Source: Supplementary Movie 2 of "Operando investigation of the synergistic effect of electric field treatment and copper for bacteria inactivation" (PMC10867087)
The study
The authors immobilise Staphylococcus epidermidis on a lab-on-a-chip device, in channels between curved-edge gold electrodes, and test how electric field treatment (EFT) and copper ions, alone or together, affect the bacteria.

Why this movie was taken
It is the EFT condition of a set that also covers copper alone and EFT with copper after the pulses. Pulses: 50 V, 2 µs wide, 2 ms period, 10,000 pulses (about 20 s in total); their start and stop are not marked in the frames. The movie is titled EFT-only, but its legend lists 2 mg/L copper and says the pulse period looks very similar in both conditions. Grey is DIC, showing the packed cells in the centre of one channel; by design the field is strongest at the narrowest part. Red is propidium iodide (PI), which enters cells with a compromised membrane and fluoresces on binding DNA. The two channels are overlaid; printed times give each image (PI_2 for PI), from 0 to about 60 s. Yellow circles are the authors' marks. Scale bar 20 µm.

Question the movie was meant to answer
Does PI staining of the cells change over this minute, and if so when and where in the channel?

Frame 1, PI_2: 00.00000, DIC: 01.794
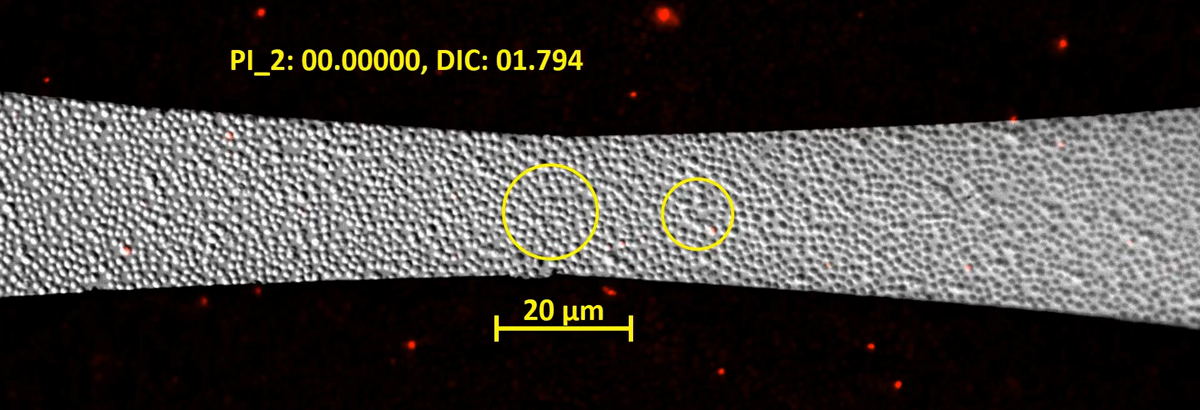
The system is a dense single layer of *Staphylococcus epidermidis*, cocci roughly a micrometre across, held in the channel between two gold electrodes. Each cell has a thick, porous peptidoglycan wall around a single plasma membrane, which keeps ions in balance, maintains the membrane potential and excludes PI. An applied field charges that membrane, adding to its resting voltage most strongly at the sides facing the electrodes. Above about a volt, lipid bilayers generally form pores, which may reseal or stay open. At the waist, where the electrodes are about 20 µm apart, 50 V gives roughly 25 kV/cm, probably enough to induce more than a volt across a coccus of this size. The experiment asks whether cells there become permeable to PI, and whether this happens during the pulses or later.

For now, nearly all the cells exclude PI, so their membranes are intact to the dye, though this does not prove they are metabolically active. The few faint PI spots in the channel, including one in the smaller circle, are scattered rather than gathered at the waist, and are probably cells damaged beforehand. Spots over the electrodes may be stray dead cells or debris. This serves as the baseline, although the frame does not show whether pulsing has begun.

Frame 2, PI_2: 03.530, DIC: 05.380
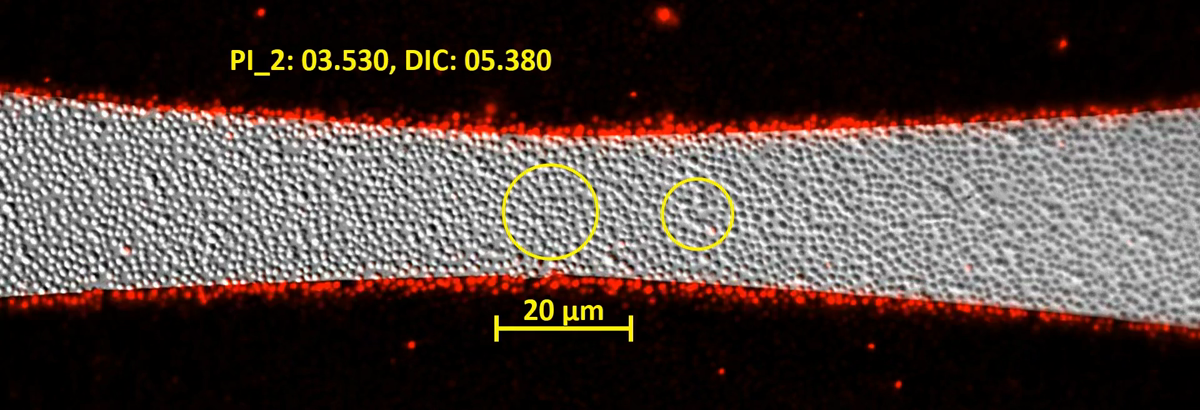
Cells along both electrode edges have lost their barrier to PI within about 3.5 s, so pulsing has probably begun. Discrete, coccus-like PI-positive bodies now line the gold within a few micrometres of each edge, and the first row or two of cells in the channel also take up some dye, a little deeper at the upper edge (about 1.5 µm) than at the lower (about 0.7 µm). Cells across the middle, including those in both circles, still exclude PI and have not visibly moved or changed shape.

The staining runs the length of both edges, thickening only modestly near the waist, so the gap-average field alone does not set the pattern: field lines crowd at the rims of thin electrodes, and cells there probably porate first. Acid, base or oxidants made at the electrodes could contribute, but damage at both edges argues against a product of only one electrode, and on a related gold chip 2 µs pulses at the same 0.1% duty cycle and 40 V gave no detectable oxidative stress (PMC11339917). The gold evidently carries many cells that transmitted light cannot show, and these excluded PI at baseline.

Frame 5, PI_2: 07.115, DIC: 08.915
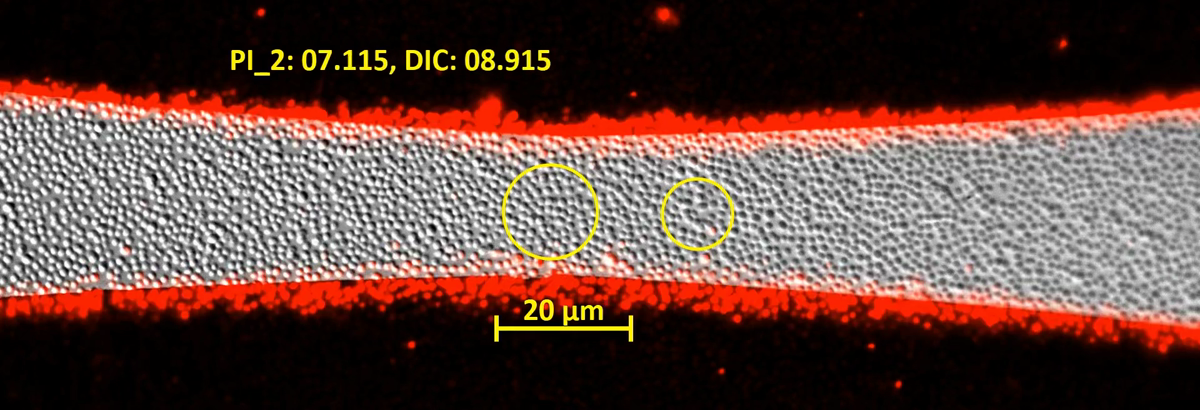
Loss of the PI barrier has deepened and widened from both electrode edges. The cells on the gold are now so bright that neighbours merge, and newly stained cocci lie several micrometres in from the rims, most clearly along the lower electrode. In the channel, staining has become strong in patches of the first two to four cell rows. Glow from the gold may add to this, but its cell-scale patchiness suggests real uptake.

If pulsing ran throughout, these cells received about 1,800 more pulses. Pores probably persist or reopen, letting dye build up on DNA, while cells in weaker field away from the rims cross the threshold as damage accumulates. Unreacted electrode products could diffuse across the channel in seconds, so the narrow bands favour local field damage, though products neutralised near the gold remain possible.

The middle cells, including those in both circles, show no new staining even at the waist, and stained cells keep their outlines, so there is no visible lysis.

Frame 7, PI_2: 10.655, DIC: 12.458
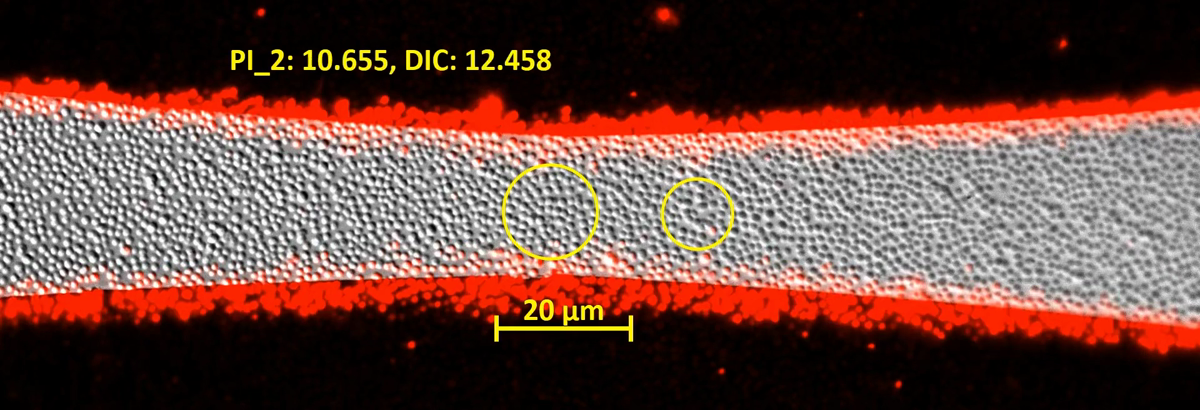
The zone of PI-permeable cells keeps creeping away from both electrode edges, but more slowly: in the channel each margin gains about 0.5 µm on average in 3.5 s, less than one cell row, mostly as single cocci and small patches filling in. On the lower electrode, individual cocci farther from the rim have become stained. In the channel, the stained margin is broader and brighter, most noticeably along the upper edge around the waist and in patches along the lower edge.

The inner boundary is ragged, with stained cocci beside unstained neighbours, so cells probably differ in susceptibility, perhaps through size, division stage or envelope state. The creep need not mean that each new cell was only just breached: cells in weaker field may have smaller or fewer pores and so take longer to accumulate visible dye. A reactive electrode product slowed by buffering or by the cells themselves could also advance this gradually.

Most cells across the middle, including the centres of both circles, still exclude PI, and the stained cocci hold their positions and outlines.

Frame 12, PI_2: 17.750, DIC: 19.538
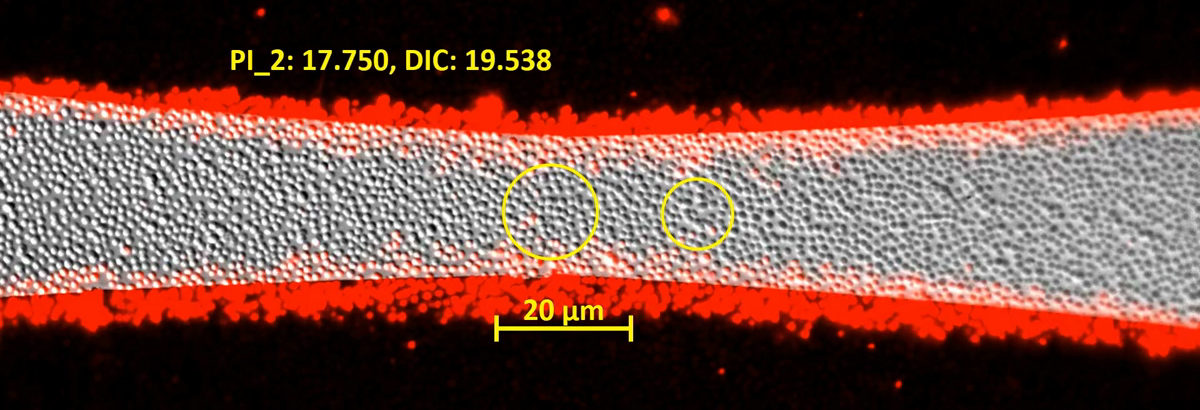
A few cocci well inside the channel are now losing their PI barrier, mainly near the waist. In the lower left of the larger circle, a small cluster that excluded the dye at 10.7 s is faintly stained by 14.2 s and clearer at 17.8 s. Beyond the smaller circle, a short string of cells below the upper edge has also become PI-positive. Most newly stained cells still belong to the edge margins, which fill in by a further 0.6 µm or so on average, chiefly by 14.2 s, and remain narrower where the channel widens.

Several of the deeper cells sit ahead of the ragged margin with unstained neighbours between, which fits a field near threshold breaching the most susceptible cells better than a smooth chemical front. The waist preference, weak early on, is now clearer. Slow brightening suggests small or intermittent pores that limit dye entry.

Most mid-channel cells still exclude PI after perhaps 9,000 pulses, if pulsing began near time zero. They could still carry pores too small or brief to admit visible dye.

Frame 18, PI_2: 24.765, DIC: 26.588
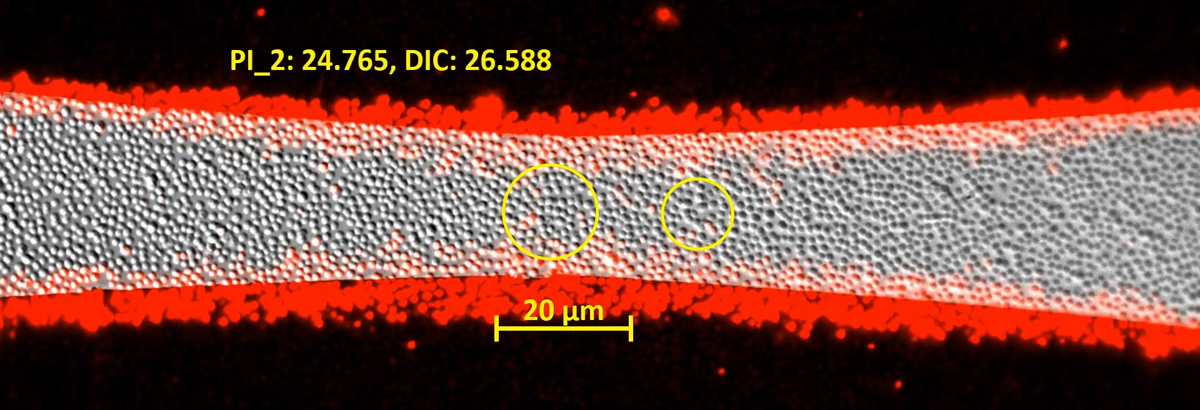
Individual cocci continue to lose their PI barrier deep in the channel, while the stained margins along the electrodes advance little. By 21.3 s, single cells had become PI-positive ahead of the upper margin on the side of the waist nearer the larger circle, and by 24.8 s they are brighter but have few new stained neighbours. Around the waist, more isolated cocci are now stained inside both circles and between them, so the waist preference grows clearer. Their neighbours still exclude PI, which again suggests cell-to-cell differences in susceptibility near threshold.

If pulsing caused the first staining, it began by 3.5 s at the latest and should end between about 20 and 23.5 s, within this interval. The later brightening may therefore be dye still entering through unsealed pores rather than new breaches; the frames cannot separate these. Unstained cells could have resealed or never been permeabilised. Stained cells keep their positions and outlines, so their walls probably still hold them together.

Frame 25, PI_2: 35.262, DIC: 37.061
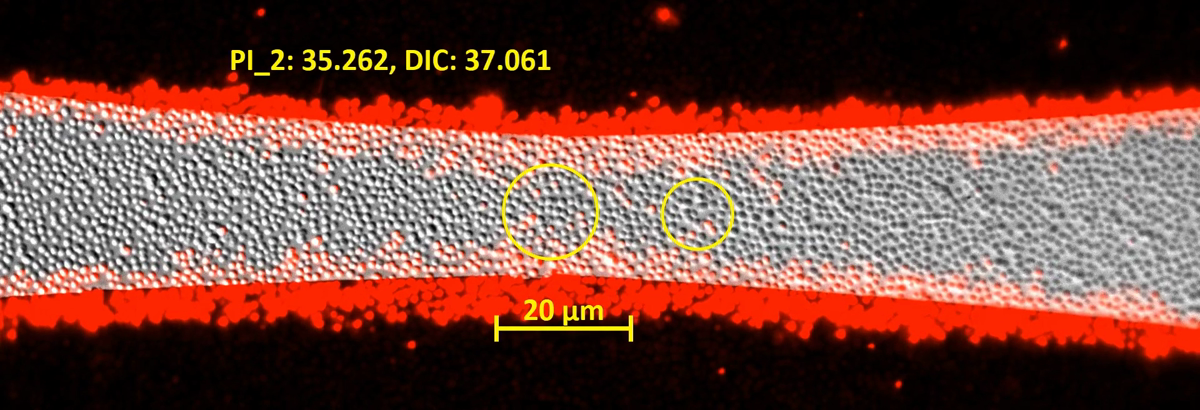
PI uptake is slowing but has not stopped. From 24.8 to 35.3 s the stained margins keep much the same ragged outline, gaining only about a third of a micrometre. Isolated cocci still go from barely stained or unstained to clear: by 28.3 s, several on the wide side beyond the larger circle; by 31.8 s, several more inside that circle; and beyond the smaller circle, one mid-channel cell that is first faint at 31.8 s. Several cells at the outer fringe of the gold also become PI-positive, one of them only by 31.8 s, and staining on the lower electrode fills in slightly.

This slowdown fits pulsing having ended around 20 to 23.5 s, with the stragglers probably still taking up dye through small pores opened earlier. An electrode product would also stop being made then, but any lasting pool of it has carried the margin onward very little.

Most mid-channel cells, including most in both circles, still exclude PI. More than 10 s after the likely end of pulsing, most probably lack large, persistent PI-sized pores, though brief, resealed or very small ones remain possible. The continued appearance of single stained cells deep in the channel could reflect slow dye entry or, if copper is present, its action on already injured membranes; nothing here tells these apart.

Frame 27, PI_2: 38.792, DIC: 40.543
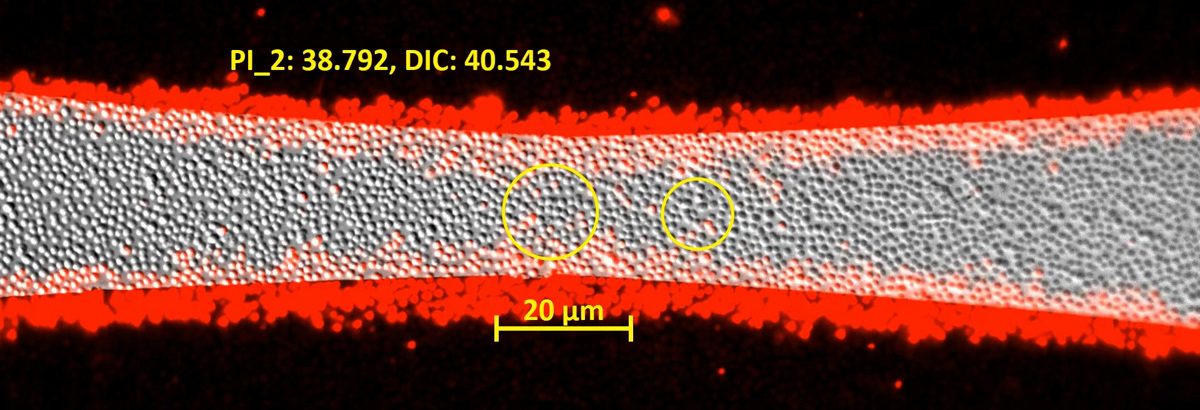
The margins hold their pattern, but a few isolated cocci are still filling with PI. Over these 3.5 s the mid-channel cell beyond the smaller circle, barely stained earlier, becomes clearly brighter. One coccus inside that circle and another just outside it show the first trace of dye. In the upper part of the larger circle another cell also deepens slightly. The other stained cells around the waist sit beside the same unstained neighbours.

PI-permeable membranes are therefore still admitting dye about 15 s after the probable last pulse, through pores that are probably small or few, or through a barrier that fails late. Most cells have stopped changing, but that does not tell us whether their membranes are still open: PI bound to DNA stays put, so a coccus that resealed after taking up dye would look the same as one that still leaks. The signal on much of the gold is also too saturated to show further uptake. The steady staining and unchanged outlines argue against gross lysis or large-scale DNA loss.

Most mid-channel cells still exclude PI. The few late ones could be slow electroporation casualties or, if copper is present, cells it has begun to breach; the movie does not distinguish them.

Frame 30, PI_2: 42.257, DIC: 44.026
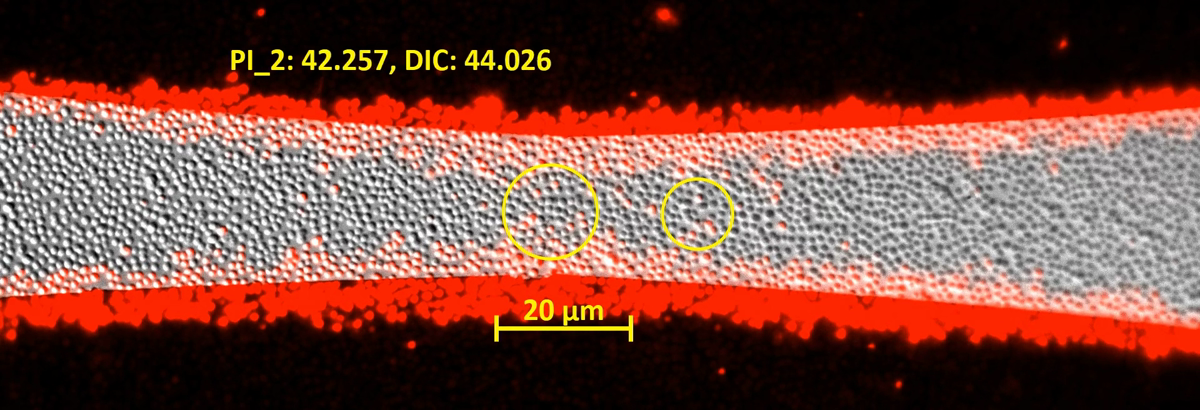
Single cocci deep in the channel are still losing their PI barrier, about 20 s after the likely last pulse. Inside the smaller circle, one cell above its centre, which at most showed a trace of dye at 38.8 s, is now clearly stained. A second just outside that circle has also become PI-positive, and the isolated cell farther from the waist brightens again. In and around the larger circle, stained cells also look stronger. The ragged margins along both edges keep their outlines.

The DIC relief softens at the same moment, so a small focus shift may account for part of the general brightening. It does not explain cells that go from unstained to stained beside unchanged neighbours.

These cells appear singly rather than as neighbours of stained cells, so damage is not visibly spreading by contact or leakage. They probably either carry pores so small that dye has only now become visible, or have membranes that failed some time after the pulses. Late failure could come from the electrical injury itself or from copper, if it is present.

Most mid-channel cells still exclude PI and keep their places in the packed layer, although this does not show that they are unharmed or able to grow.

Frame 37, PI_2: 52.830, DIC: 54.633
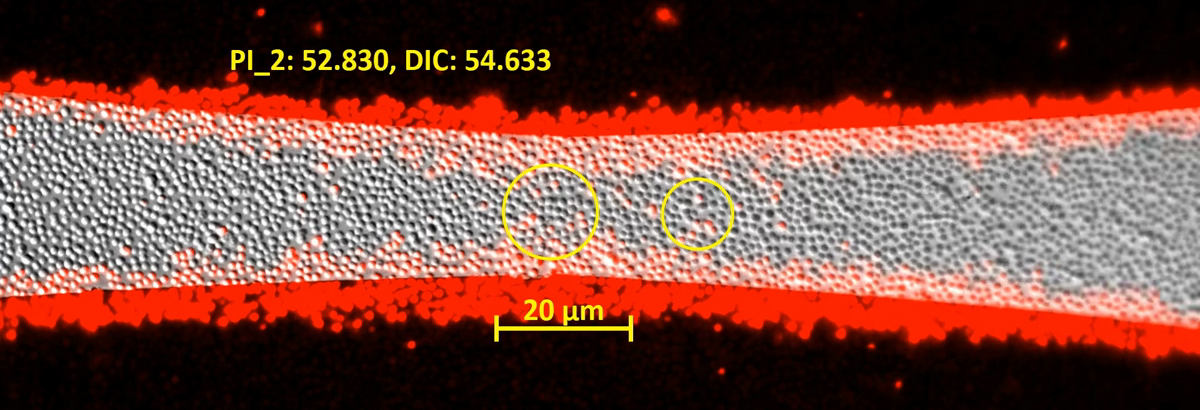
The population is now close to a plateau, about 30 s after the likely last pulse. In the channel, the ragged margins are steady and no further coccus clearly loses its barrier in these 10.6 s. The late stainers are still filling, however: the cell above the centre of the smaller circle, the one just outside that circle and a companion to the stained pair within it all brighten steadily beside unstained neighbours. Their membranes therefore probably still pass PI, or have left so little open that dye loads over tens of seconds.

Stained cells across the middle show that PI reached it, so lack of dye is unlikely to explain exclusion by the rest. Most of those membranes either never formed PI-sized pores, closed them before visible dye entered, or leak too slowly to show yet. Subtler injury, such as ion leakage or lost membrane potential, would not be reported by PI.

On the gold, a few bodies at the outer fringe of the stained bands also brighten markedly between 42.3 and 52.8 s. About 13 µm out on the upper electrode a faint new speck appears by 49.3 s and strengthens; it is probably a drifting cell or debris coming to rest. The fringe bodies could be late-stained attached cells or settled ones. There is no broad second wave, which is expected without copper but cannot rule it out.

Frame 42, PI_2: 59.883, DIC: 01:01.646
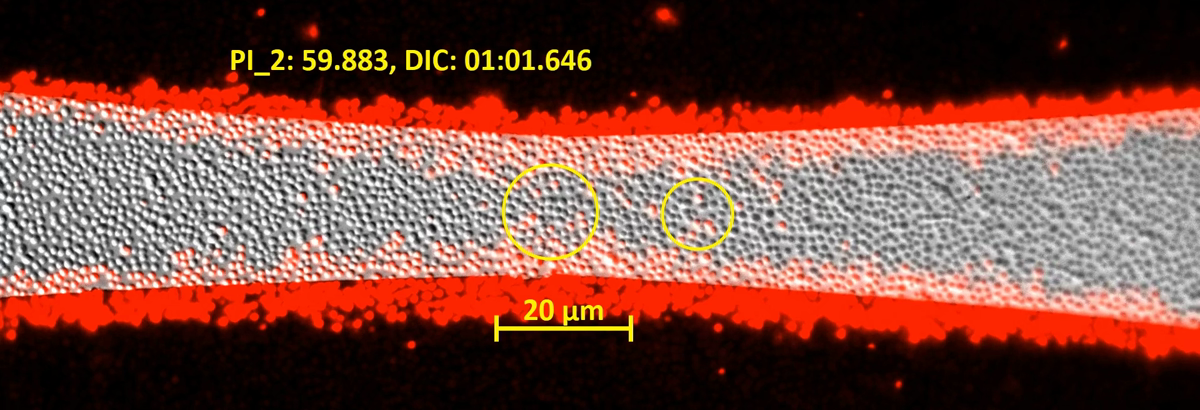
The bacteria end the minute near a plateau: over these last 7 s the margins and most isolated stained cells around the waist keep the same unstained neighbours and their outlines. The late stainers in and beside the smaller circle still gain a little PI, and one cell ahead of the lower margin on the far side of that circle, faint before, becomes more visible. Dye entry has therefore not quite ceased nearly 40 s after the likely last pulse, although it is confined to a few cells and is not spreading as a front. The speck far out on the upper electrode shifted by less than 1 µm and brightened further, as a loosely attached or settling body would.

Over the minute, most PI staining arises in the first 25 s, beginning in cells at the electrode rims and then reaching scattered cells near the waist. Additional single cells appear until about 42 s, after the likely end of the pulses, and the latest of these go on brightening to the end. Most mid-channel cells still exclude PI. Sublethal injury or slower copper damage could lie beyond this dye and this minute; the movie alone cannot tell.

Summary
*Staphylococcus epidermidis* cocci keep PI out with a single plasma membrane beneath a porous wall. Pulses charge this membrane and can open pores, after which PI enters and binds DNA. At 0 s nearly all the cells excluded PI. By 3.5 s, cells along both electrode rims, on the gold and in the nearest channel row or two, had become permeable. These margins widened raggedly, quickly to 7.1 s and then ever more slowly, to reach about 4 µm by 24.8 s. From about 14 to 25 s, isolated cocci farther in, mainly around the waist, also stained. If the first staining marks pulsing, the pulses ended around 20 to 23.5 s. Uptake then slowed, but single cells kept appearing until about 42 s, and the latest ones were still brightening at 59.9 s. Stained cells kept their places and outlines, so there was no visible lysis, and most mid-channel cells never stained. Local field damage with cell-to-cell differences in susceptibility probably explains the main pattern. The companion copper-only movie shows no growing rim band over a similar minute. Electrode oxidation seems a lesser candidate, because 2 µs pulses at 0.1% duty cycle and 40 V gave no detectable oxidative stress on a related chip (PMC11339917), though at lower average field.

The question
Yes: PI staining rises, with about 85% of the final stained channel area present by 24.8 s. It starts along the whole length of both electrode edges (0 to 3.5 s), widens inward (7.1 and 10.7 s), and reaches scattered cells around the waist, including inside both circles (17.8 and 24.8 s). Further single cells stain after the likely end of pulsing: in the larger circle by 31.8 s, and in, beside and beyond the smaller circle between 31.8 and 42.3 s. After that the margins are steady and only a few late cells still brighten. The movie answers when and where clearly, but the cause only partly. Pulse timing is unmarked in the frames, the copper status is ambiguous, and PI reports neither sublethal injury nor death directly. A small focus shift near 42 s exaggerates the general brightening there, and saturated signal on the gold could hide later uptake.

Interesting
First, staining follows the electrode rims more than the waist. The stained band on the gold ends wider at the lower electrode (about 5 versus 3.4 µm), yet the channel margin is no wider there (about 4.5 versus 4.9 µm). Rim field crowding could explain the rim bias. Because the asymmetry does not carry into the channel, uneven cell coverage or edge geometry is at least as likely as polarity or electrode products. I am confident of the pattern, not the cause. Swapping polarity, modelling the field and imaging pH or oxidants would test this.

Second, stained and unstained cocci sit side by side around the waist from about 18 s onward. Size, division stage or envelope state may set each cell's threshold; in *Lactobacillus plantarum*, cell size is linked to the critical field (PEF work, PMC6934533). The mosaic is clear; its basis here is a guess. Labelling septa before pulsing, then stepping the voltage, would test it.

Third, a handful of mid-channel cells first show PI some 10 to 20 s after the likely last pulse and fill over tens of seconds. Slow entry through small pores, delayed membrane failure and copper acting on injured cells would all look like this. Adding PI only after pulsing, using a membrane-potential dye and repeating with and without copper would separate these; following regrowth would show whether the unstained majority is unharmed.

